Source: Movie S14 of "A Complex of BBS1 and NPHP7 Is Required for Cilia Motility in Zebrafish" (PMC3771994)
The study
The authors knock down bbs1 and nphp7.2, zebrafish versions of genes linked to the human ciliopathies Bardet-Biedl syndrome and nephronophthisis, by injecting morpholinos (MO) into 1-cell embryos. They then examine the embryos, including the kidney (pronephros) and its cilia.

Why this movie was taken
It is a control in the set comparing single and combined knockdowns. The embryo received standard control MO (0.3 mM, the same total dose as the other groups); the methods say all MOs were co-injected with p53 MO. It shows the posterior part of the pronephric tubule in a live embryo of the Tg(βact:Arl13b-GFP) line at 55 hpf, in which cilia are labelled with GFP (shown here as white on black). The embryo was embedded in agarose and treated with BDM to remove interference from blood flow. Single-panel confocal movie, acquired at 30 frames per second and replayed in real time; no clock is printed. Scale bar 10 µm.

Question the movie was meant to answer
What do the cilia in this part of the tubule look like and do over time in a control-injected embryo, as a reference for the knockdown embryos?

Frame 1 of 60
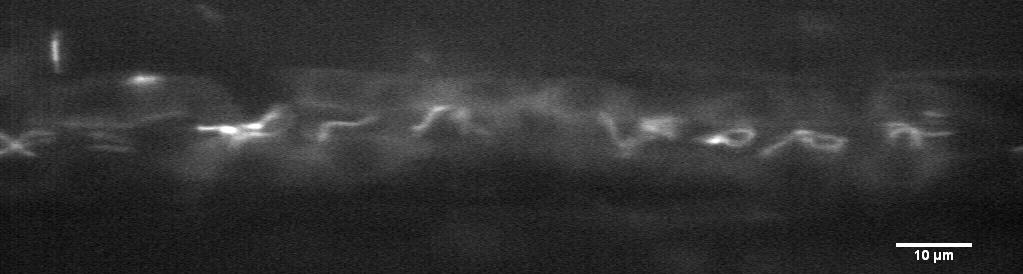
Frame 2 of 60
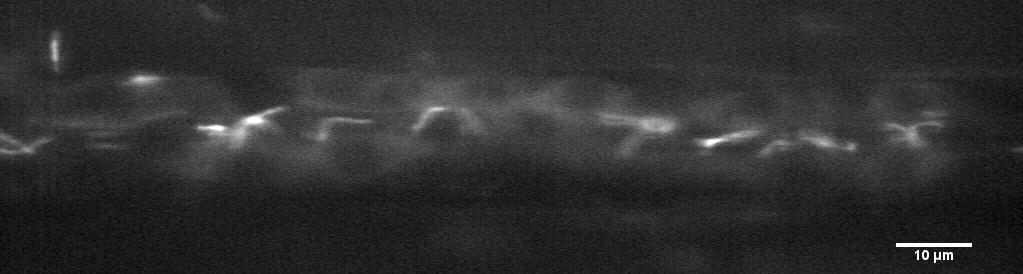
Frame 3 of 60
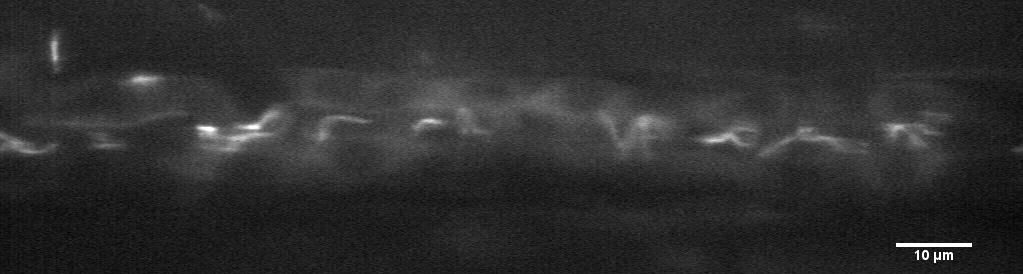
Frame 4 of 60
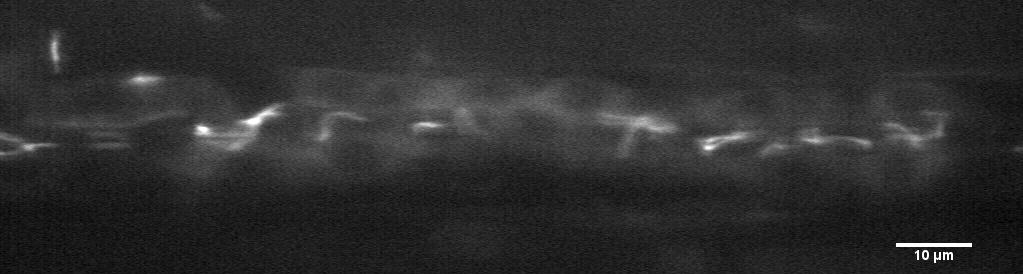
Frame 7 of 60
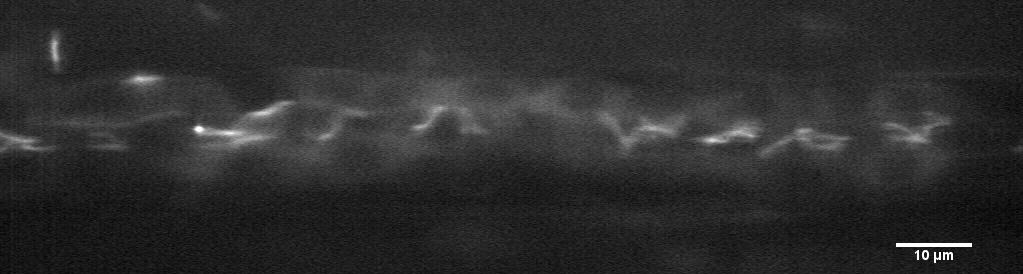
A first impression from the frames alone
Two neighbouring cilia slow down together and keep an approximately 2:1 order of states, hinting at a shared beat frequency or shared sampling drift. Seen: the cluster cilium is a rod or a collapsed spot at times that track the hooked cilium's shape. Rod goes with step (about frames 11-17 and again 31-41), spot goes with hook (19-22 and 43-51), and a second collapse falls as the hook droops toward its S (4-9, 29, and starting at 60). The cluster cilium thus goes through about two collapses per hooked-cilium cycle, and both linger longer in the second cycle. The phase wobbles: the hook has only begun to droop at frames 4 and 60 but is a full S by 29. This qualifies the summary's statement that there is no shared rhythm. Inference: a planar-tilted beat could leave the focal plane twice per beat, so both cilia may beat at one frequency near a multiple of 30 Hz, weakly coupled through the fluid. A wandering camera interval, a common temperature or light effect, or coincidence over only five collapses would also fit.

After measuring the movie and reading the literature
Neighbouring kidney cilia show no proven shared rhythm
Two neighbouring zebrafish kidney cilia that seem to slow down together are probably slow-motion sampling illusions of two fast cilia beating at slightly different speeds, and two seconds of film give no reliable sign that they are linked.

True frequencies, frame timestamps and the base of each cilium could not be checked, so the cause given here is inferred.

The cilia of this control kidney tubule were filmed at 30 frames per second, probably close to their beat rate. A regular beat then appears as slow motion, forwards or backwards, depending on whether it lies just above or below a multiple of the camera rate.

The first reader saw a rod that collapses to a spot and a neighbouring hook, apparently in a 2:1 order and slowing together. Both sequences are real. The hook makes 2 full cycles and then almost stalls; the rod collapses 5 times. The overall ratio is 1.9, but it is 1.4, 1.7 and 4.8 in successive thirds, and no tested lock beats shuffled controls. All 3 hook resets fall near a collapse, but 2 of 5 collapses have no reset, and such a match occurs about one time in ten by chance.

Bend direction is the most informative measurement. The hook bend moves outward in 14 of 17 mid-range steps. The rod shrinks toward its fixed end in 5 of 5 collapses, 16 of 17 mid-range steps at one threshold but 12 of 19 at the loosest. The next cilium's bend also moves inward. If bends travel from base to tip and the left ends are bases, the hook beats just above the camera multiple and the other two below. With that multiple at 30 Hz, this suggests about 31, 28 and 26 Hz, not measured directly.

This weakens shared causes. Camera drift would shift all signed rates alike. The hook fell by 1.10 Hz; the rod's interval (-0.28 to 2.60) excludes such a fall, and the third cilium's (-0.84 to 1.34) does so only marginally. Only the hook's own slowing is clear. Against my reading, smoothed rod and hook rates correlate at 0.64 (p=0.015), weaker without the first frames. Weak fluid coupling remains possible, though the phase difference ran 6.7 signed cycles with no lock.

None of five other movies contains a comparable slow pair, so replication is not possible here. The source passages read describe motility only qualitatively, and Figures 6, 7 and S9 plot no motion. Local synchrony amid unequal frequencies is known in zebrafish nose and brain, and 30 frames per second is known to be too slow for measuring beats. For this pair, the apparent shared rhythm is best read as undersampling, and apparent stalling is not by itself evidence of reduced motility.

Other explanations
1) Same true frequency, rod crossing the focal plane twice per beat (first reader): FOR, overall ratio near 2. AGAINST, doubling would keep the hook's outward direction, but the rod shortens toward its fixed end in 5 of 5 collapses; ratio not constant; no 1:2 lock. About 6%; survives mainly if the rod's base is misidentified.
2) Camera interval drift: it must move all signed rates the same way by nearly equal Hz. Hook fell 1.10 Hz; the rod's CI (-0.28 to 2.60) excludes such a fall, while that of x=430 (-0.84 to 1.34) only marginally does. Depends on the inferred directions; timestamps unavailable. About 4%.
3) Common temperature, light or drug (BDM) effect: same argument, not independently tested. About 5%. Bleaching is mainly in the first frames.
4) Weak fluid coupling: FOR, smoothed-rate correlation, and signed point estimates converge (4.1 to 2.2 Hz apart). AGAINST, rod change includes zero, no lock and no phase-dependent speed (little power with under 7 relative cycles). About 5%.
5) Chance plus ordinary frequency wander: included in the best explanation.

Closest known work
Nearest: PMC9940908 (passages read): zebrafish nose and adult brain; beat frequency heterogeneous in stable patches, synchrony only local, some cilia share frequency by coincidence. Same: unequal frequencies in one tissue. Differs: dense carpets, proper sampling, not pronephros; there pixels within about 20 um tend to be coherent, whereas this pair shows no lock.
PMC9178357 (passages read): 30 frames per second impairs beat-frequency measurement; 150 or more advised. Differs: mouse airway and ependyma, no aliased pairs.
PMC3973360 (passages read): Chlamydomonas flagella pair, lock, drift and slip, at high speed. Same: phase method and coupling ideas.
PMC4113993 (search abstract only, not opened): fluid coupling of Volvox flagella with different intrinsic frequencies.
PMC6008050 (passages read): cites Kramer-Zucker 2005; no usable pronephric frequency.
LEFT AS NEW: only a description of two aliased pronephric cilia in one embryo; no mechanism.

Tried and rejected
PCA phase of faster cilia (x=640, 730, 830, 910) was too ambiguous to unwrap. Half-movie peak frequencies were unstable. Circular-shift tests of strongly smoothed rates gave p near 0 for rod-hook, against my reading, but only about 4-8 independent windows exist and hook-x430 also gave p=0.02. PCA dwell times partly reflect rod geometry and its near-saturated spot. Automatic directions near 15 Hz and in weak regions were ignored. The a check trend fits (rod 0.66 +/- 0.72 Hz per s) are superseded by the half-to-half intervals of a check. The first S15 analysis ran out of memory and was redone in tiles for rate only, not direction. Rod length at threshold 140 gives a weaker direction result (12:7).

